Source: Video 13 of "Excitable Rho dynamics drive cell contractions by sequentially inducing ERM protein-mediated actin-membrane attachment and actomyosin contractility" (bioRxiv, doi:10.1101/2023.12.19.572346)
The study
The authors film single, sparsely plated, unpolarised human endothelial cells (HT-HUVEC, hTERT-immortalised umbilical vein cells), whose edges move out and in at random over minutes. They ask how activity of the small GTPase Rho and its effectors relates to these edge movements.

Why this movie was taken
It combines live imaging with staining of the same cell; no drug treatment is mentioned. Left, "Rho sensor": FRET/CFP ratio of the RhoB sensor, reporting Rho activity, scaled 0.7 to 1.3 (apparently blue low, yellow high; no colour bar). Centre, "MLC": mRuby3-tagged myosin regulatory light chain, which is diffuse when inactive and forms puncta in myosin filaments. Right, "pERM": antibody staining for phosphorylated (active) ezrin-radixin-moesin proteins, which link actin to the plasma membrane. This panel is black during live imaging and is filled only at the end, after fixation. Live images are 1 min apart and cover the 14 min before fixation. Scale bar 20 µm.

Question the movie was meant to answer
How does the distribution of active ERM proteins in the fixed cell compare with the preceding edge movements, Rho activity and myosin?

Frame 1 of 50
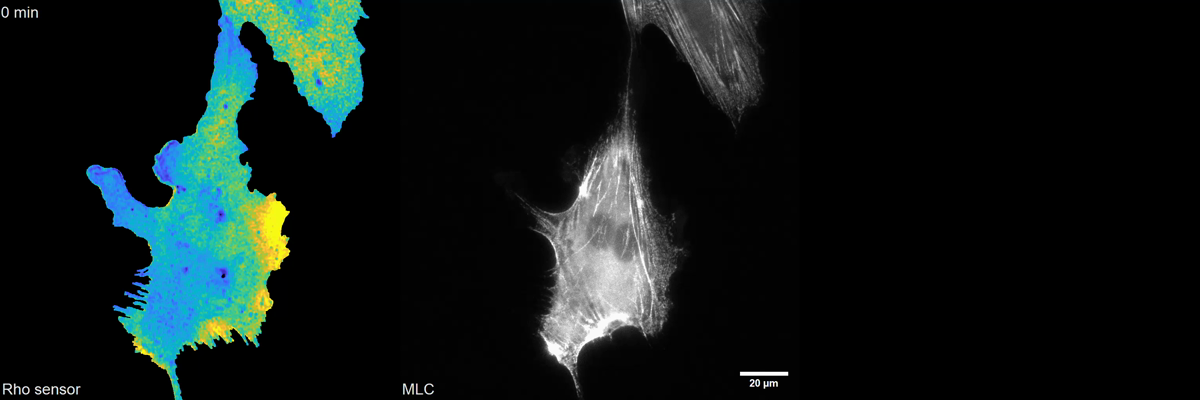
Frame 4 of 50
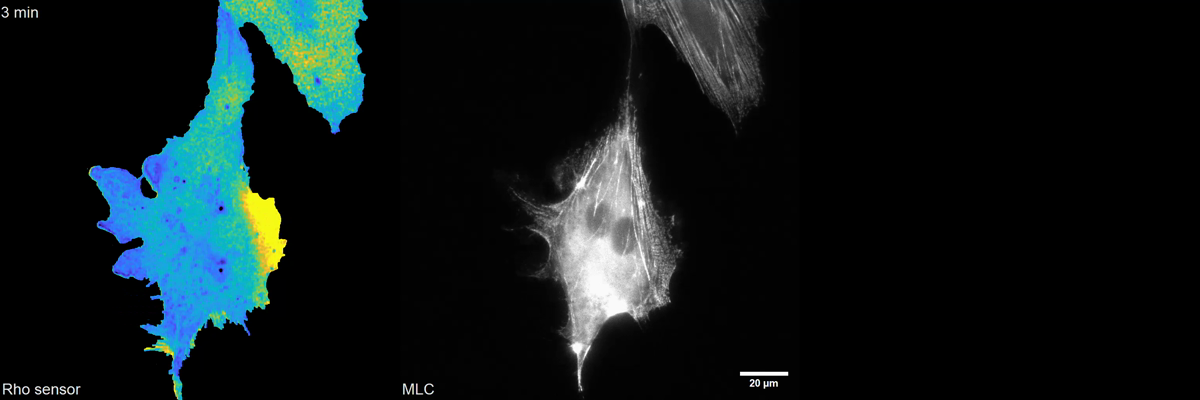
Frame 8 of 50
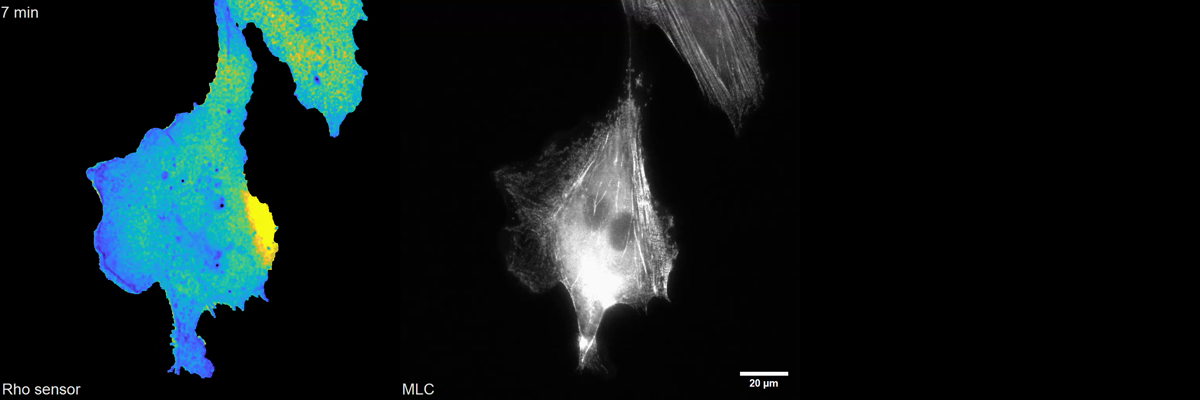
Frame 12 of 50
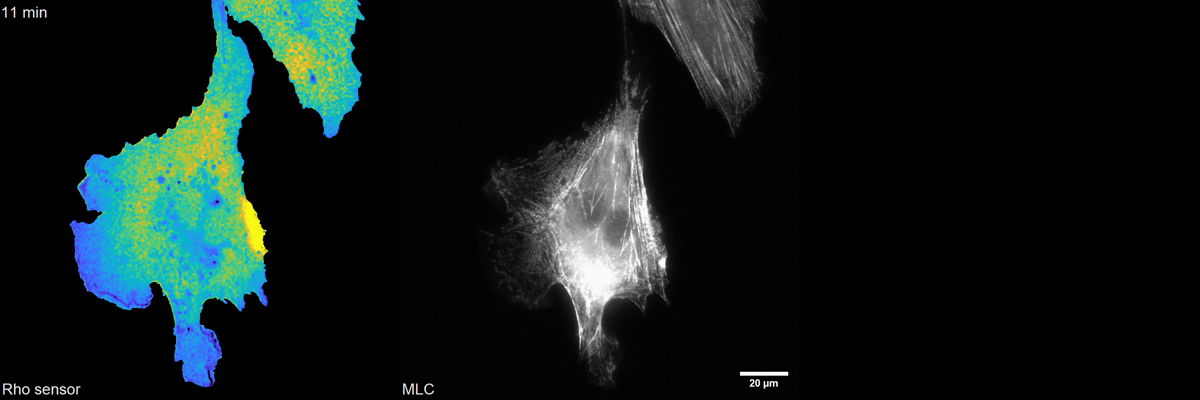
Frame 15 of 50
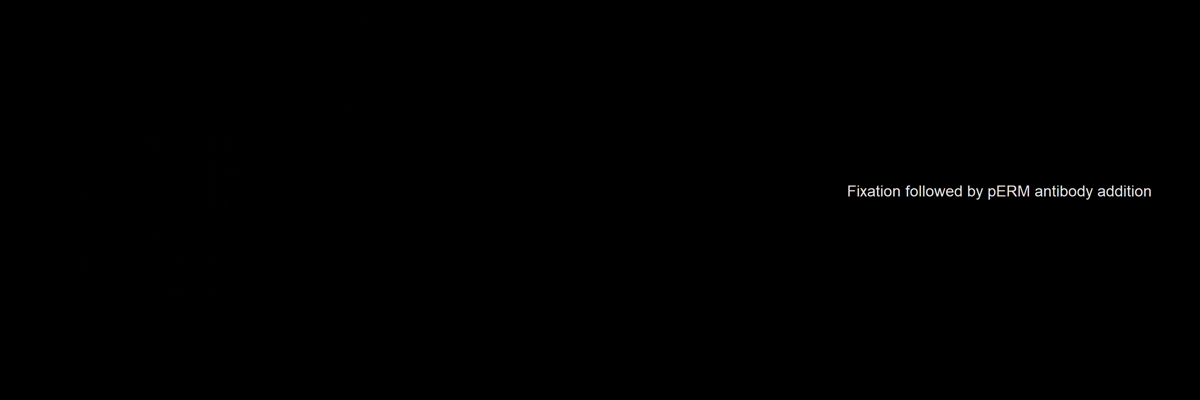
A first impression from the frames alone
The high-Rho zone has a nearly fixed, straight inner border that seems to lie along a long stress fibre, and the retracting edge narrows it from outside. Seen: from about 2 min the inner border of the strip is sharp and straight and barely moves, while the outer edge retracts towards it. The strip therefore narrows mainly from outside. Matching the two panels by cell outline, the border falls close to the long flank stress fibre in the MLC panel, with high Rho outside the fibre and much lower Rho inside. Inference: the bundle, its adhesions, or the step from thin lamella to thicker body may confine Rho activity, and the retracting edge may dock onto the bundle. This would explain both the narrowing strip and the late dense bundle without a fall in local Rho activation. The background does not explain why the zone has such a border.

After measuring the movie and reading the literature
Active-Rho zone shrinks as edge outruns inner border
In all 7 retractions measured in three cells, a patch of active Rho shrank because the cell edge moved in further than the patch's inner border, but the border stayed nearly still in only 4 of them and was not shown to be held by a stress fibre.

The test that would decide the first reader's idea, cutting the fibre, cannot be run here, and the tests that could be run went against it. The long stress fibre does not mark the border of the active-Rho zone. Early on the border lies about 7 µm outside that fibre and 3 µm outside the outermost distinct one; later the myosin array grows into the zone, and at the end the densest myosin lies inside it. Median myosin signal in the zone rises about tenfold. Fibre, border and edge run nearly parallel, so alignment proves nothing.

The 'nearly fixed' border is also only partly right. Between frames 3 and 9 the edge moved 4.5 µm and the border 1.1 µm. Over the whole movie, by a fixed rule, the figures are 11.2 and 6.7 µm. The border is no straighter than the cell edge, and much of its flat plateau is display clipping.

What does hold is simpler. In 7 of 7 retractions in three cells (Videos 13, 10 and 14) the edge moved in further than the inner border, at three thresholds, so the zone was narrowed from outside. The border moved no more than a quarter as far as the edge in 4 of 7; it moved about half or more as far in this movie, in one Video 10 event and in one Video 14 event. An eighth patch did not retract enough to test. Lines were placed by eye, so these are examples and not a survey.

Of four events with labelled myosin, none shows a fibre holding the border. In one, no bundle is visible along the border when the zone appears, and myosin gathers there afterwards. In Video 12, after ROCK inhibition has dissolved the fibres, bounded high-Rho areas remain. Their borders are shallower on median than here, but so are several with fibres in Video 10. Thickness is unlikely to explain the signal, as thin lamella elsewhere in this cell is low.

The best reading is a Rho zone of finite depth whose inner limit lags behind the retracting edge, with myosin gathering in it. Whether Rho causes the bundle, whether myosin holds back Rho at the inner side, or whether the lamella is simply compressed, is untested. The authors' Fig. 4a displays the sequence, and their delayed myosin, inward-moving actin and myosin feedback supply the likely mechanism. Fibroblast and modelling work describe related RhoA zones. Only the comparison of edge with inner border is left as new, and it is small.

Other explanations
1. A pre-existing stress fibre or its adhesions confine Rho: about 10%. Needed test, cutting the fibre, cannot be run. For: zone lies outside the main myosin array in frames 3-5 here and in the Video 10 top event, and borders in fibre-free Video 12 are shallower on median (0.023-0.024 per µm against 0.035-0.056 here). Against: 3-7 µm offset and final overlap, the Video 10 bottom event, and bounded high-Rho areas in Video 12 without fibres, whose steepest tenth (0.05-0.08) matches the main movie. The shallower median may simply reflect drug, cell or zone size; Video 10 zones with fibres are also shallow (0.026-0.039).
2. Passive compression of a lamella whose whole area is Rho-active: about 15%. For: explains a slower inner border, the partly moving border here, and denser myosin. Not tested.
3. Thickness or geometry: about 5%. Against: thin left lamella in the same cell reads 0.86-0.90; the RhoB sensor shows the least localisation bias (Supp. Fig. 1, r about -0.19). No sensor-dead control at retracting edges was found.
4. Display clipping as main cause: about 5%. It sharpens the look, but edge outruns border at all three thresholds in 7 of 7.

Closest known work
Nearest: PMC11378911, the published version of the source (opened at passages): same cells, Rho then myosin, inward-moving actin, ERM clutch, myosin feedback. Left over: only the measured comparison of edge and inner-border movement. 
PMC4766498 (opened at passages): RhoA gradient several µm from the edge, RhoA on in retraction, lamellar stress-fibre network condenses on retraction; fibroblasts, inner border not described in the passages read. 
PMC7710677 (opened at passages): Rho pulse width depends on GEF-H1 diffusion, myosin a slow local inhibitor; a finite zone without a fibre barrier; not edge retraction. 
PMC5477492 (abstract only): local optogenetic RhoA recruits actin and myosin.

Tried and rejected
Hand-chosen start and end frames for Video 10 replaced by the fixed rule in a check. My earlier statement that narrowing was 'well over half' from outside was wrong: the border moves inward, so all net narrowing is from outside. Panel misregistration: outline overlap favoured 3-5 px with small gain, as expected from dim MLC at thin edges; sharp tips overlay without shift, so no correction; a 2 µm error would not remove the 7 µm offset, but could affect the 3 µm one. Steepest MLC fall jumped between features. Angle alignment is uninformative. First Video 12 gradient had a wrong scale, redone in a check. Body drift by phase correlation was inconsistent.

